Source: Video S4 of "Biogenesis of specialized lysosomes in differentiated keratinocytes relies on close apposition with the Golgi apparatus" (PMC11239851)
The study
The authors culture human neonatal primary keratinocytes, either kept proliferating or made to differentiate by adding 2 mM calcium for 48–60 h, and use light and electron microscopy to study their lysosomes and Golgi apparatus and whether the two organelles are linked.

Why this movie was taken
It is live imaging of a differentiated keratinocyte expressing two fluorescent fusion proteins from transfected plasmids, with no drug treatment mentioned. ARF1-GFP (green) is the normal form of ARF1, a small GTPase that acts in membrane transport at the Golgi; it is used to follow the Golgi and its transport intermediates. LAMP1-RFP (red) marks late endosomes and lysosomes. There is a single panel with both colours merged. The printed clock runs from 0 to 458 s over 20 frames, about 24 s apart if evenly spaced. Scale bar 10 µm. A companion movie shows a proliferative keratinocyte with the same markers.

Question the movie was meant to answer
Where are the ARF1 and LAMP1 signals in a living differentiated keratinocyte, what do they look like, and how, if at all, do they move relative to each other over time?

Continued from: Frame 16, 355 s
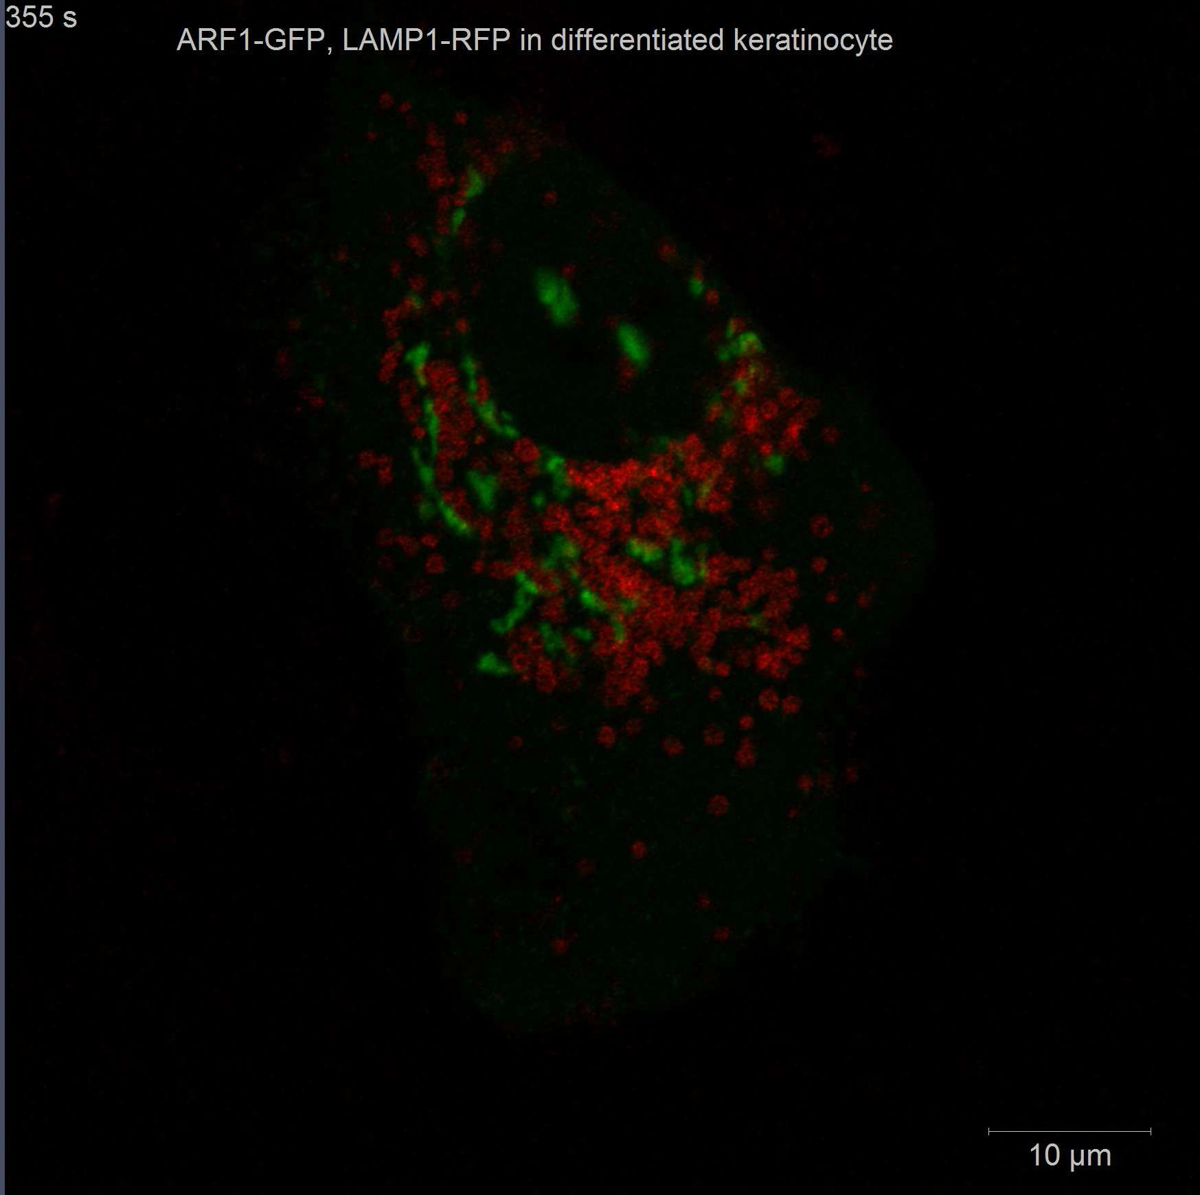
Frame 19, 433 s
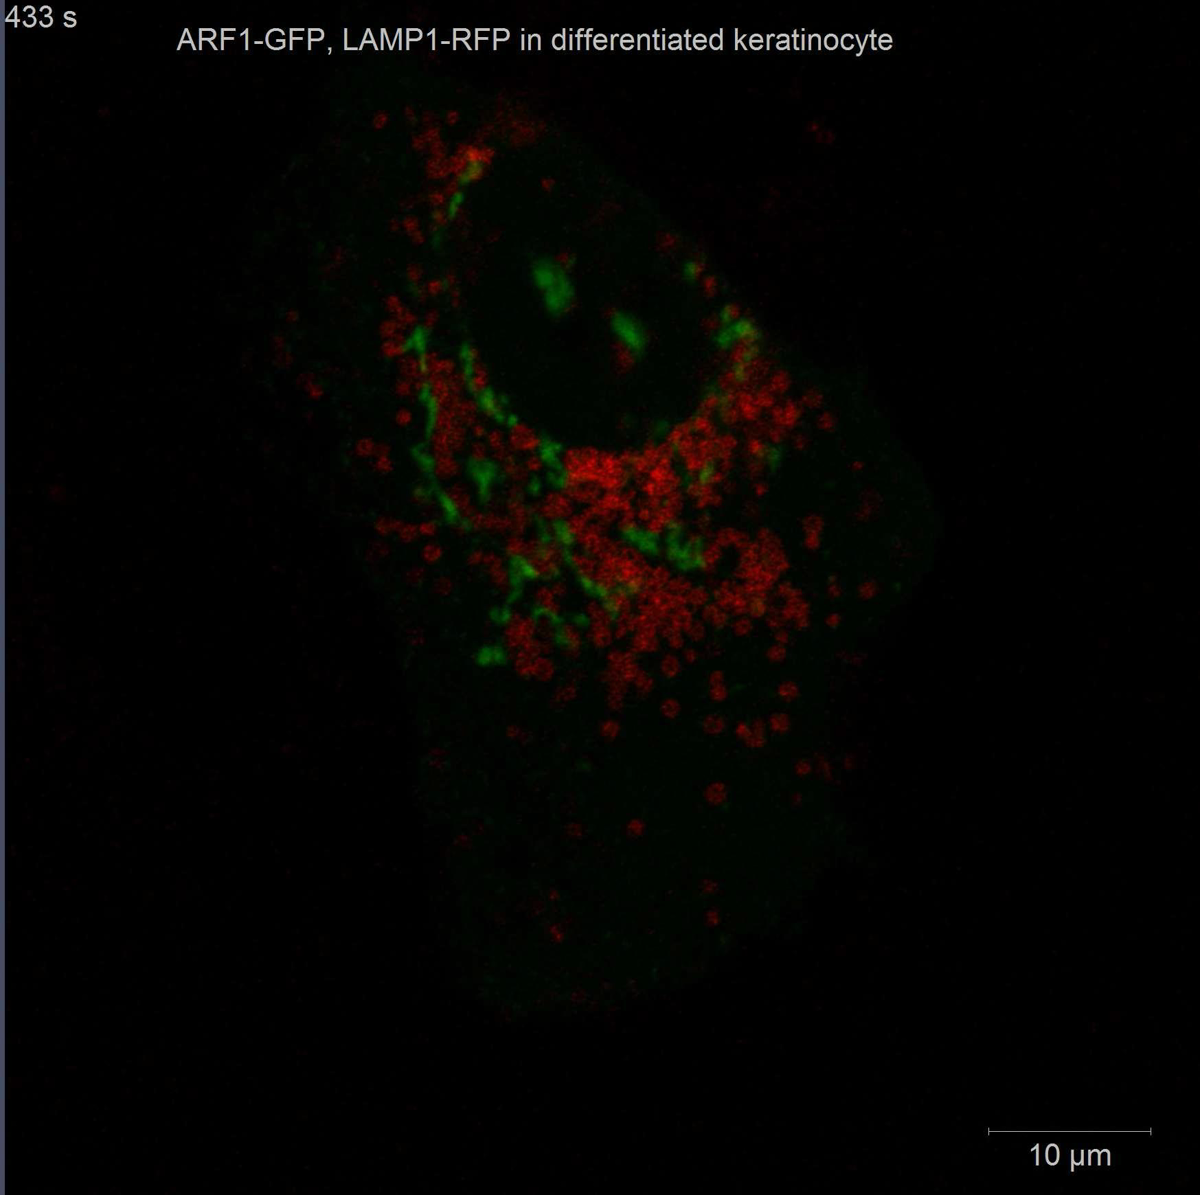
The outlying lysosomes pack closer to the main mass while the Golgi stays anchored. A LAMP1 chain briefly links the flank cluster to the perinuclear band at 379 s, then breaks up. By 433 s these lysosomes sit beside the central ARF1 element, partly encircling an unlabelled space about 2 µm long, perhaps another organelle or just a packing gap. Groups still open and close, but the outlying LAMP1 signal now lies about 3 µm nearer the nucleus than in the first minute. This fits bidirectional motor transport with a net inward bias. The band along the lower nuclear envelope remains dense.

Golgi elements remodel in place: the central pair becomes a lobed row, and the rod near the lowest element narrows toward its lower end. At 406 and 433 s a fine ARF1 thread again runs from the lower end of the long strand to the neighbouring element, along much the same path as at 135 s. Recurrence makes a real tubular link more credible, though shifting focus could also reveal it.

The recurrent LAMP1 overlap at the central element fades by 379 s. The ARF1 tail also lies almost free of LAMP1 at 379 s, before partial overlap returns, so its contact is intermittent. At the upper nuclear flank, LAMP1 bodies gather around an ARF1 element and cover its tip by 433 s, the most extensive overlap seen there. Overlap at the ring-like element persists, without proving attachment.

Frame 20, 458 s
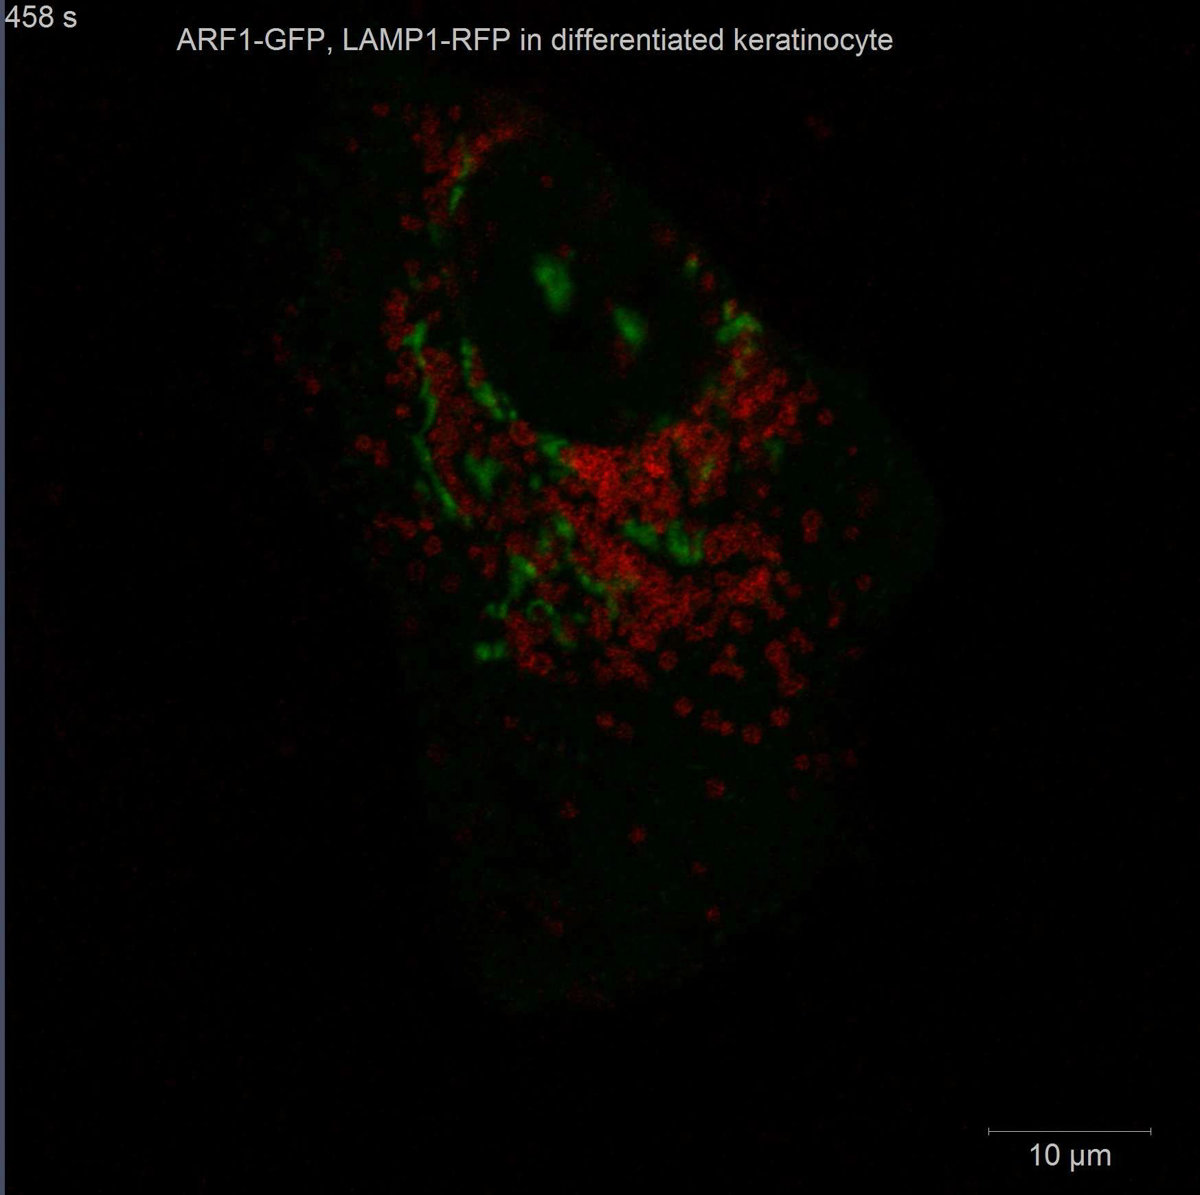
The packed flank lysosomes loosen in this last interval while the Golgi elements hold their stations. The cluster beside the central ARF1 element splits into two arms, with single rings and a short column along its outer side. The unlabelled space it enclosed opens into the gap between the arms, making a transient packing gap more likely than a fixed organelle. This is a local rearrangement: the outlying lysosomes are on average no farther from the nucleus than at 433 s, so the net inward shift is not reversed. The dense band at the lower nuclear envelope stays put.

Near the lowest element, an arched ARF1 thread curls into a nearly closed loop about 1 µm wide, probably a flexing tubule or cisternal rim, although tilt could contribute. The overlap at the upper nuclear flank weakens only slightly and still covers most of the ARF1 tip. The ARF1 tail overlaps LAMP1 only in part, while some overlap remains at the ring-like element. The LAMP1 body nestled against the perinuclear strand from the start is still beside it, making this the longest-lasting pairing.

Over 458 s, then, a dispersed, anchored Golgi shares its territory with mobile lysosomes. Most contacts turn over; a few last, making tethering plausible but not demonstrated.

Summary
In this differentiated keratinocyte, ARF1 marks a dispersed Golgi: many short elements beside the nucleus and through the adjacent cytoplasm. Numerous LAMP1-positive late endosomes and lysosomes, many with unlabelled lumens, crowd the same territory. Across 458 s most Golgi elements hold their relative positions, probably anchored by matrix and cytoskeleton, while their outlines flex. An ARF1 strand left of the nucleus lengthens by 59 s, a fine thread runs from its lower end to the next element at 135 s and again at 406–433 s, and another thread curls into a loop by 458 s; tubulation or focus could explain these.

Lysosomes are more mobile. Outlying groups loosen and regroup repeatedly, and on average end about 3 µm nearer the nucleus than in the first minute, with the clearest shift between 59 and 135 s. This fits bidirectional microtubule transport with a net inward bias. The cluster at the lower nuclear envelope opens at 206 s and repacks by 255 s. Most overlaps come and go; the most lasting pairing is a LAMP1 body held against a perinuclear ARF1 strand throughout. Total ARF1 signal falls to about a quarter and LAMP1 to about half, probably by photobleaching, so late losses of faint threads, specks and overlap are less certain.

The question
The movie answers this partly. Location and appearance are clear from 0 s: ARF1 marks scattered strands, rods and fine specks, LAMP1 marks abundant vesicles often seen as rings, and the two interleave but remain distinct. Only about a tenth of the bright ARF1 area coincides with bright LAMP1, roughly half of what shifting the elements by one to two microns would give, so they intermingle yet exclude each other. Relative movement is also clear in outline: lysosomes regroup around Golgi elements that stay put after allowing for shared drift. Overlap at the central element recurs at 0, 108, 159, 282 and 331–355 s and fades by 379 s, and overlap on a thin ARF1 tail is intermittent. The perinuclear pairing lasts to 458 s, and overlap around the ring-like element persists with varying strength. One optical plane every 24 s cannot distinguish tethering from confinement or stacking, or show fusion or cargo transfer.

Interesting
First, two ARF1 patches lie within the nuclear outline throughout, with LAMP1 spots beside them, and move with the nucleus. They are probably Golgi and lysosomes in envelope folds or above or below the nucleus, though an overexpression effect remains possible. Separate round ARF1-poor spots look more like nucleoli, as similar spots do in the proliferative keratinocyte. I am sure of the signal, unsure of its depth; z-stacks with lamin and nucleolar markers, or electron microscopy, would resolve it.

Second, the inward shift of outlying lysosomes could be dynein bias, a response to imaging light, or lysosomes moving in depth. I am fairly confident of the shift in this plane, since the total outlying LAMP1 area changes little, but it is one cell. More cells, lower light doses and dynein inhibition would test it.

Third, several solitary far lysosomes end within about half a micron of where they began relative to the cell, while flank clusters repeatedly regroup. This could mean separate pools differing in motor recruitment, track access or maturity. I am moderately confident, since sparse sampling could hide excursions. Faster volumetric imaging with microtubule and acidity markers, plus nocodazole, would test it.

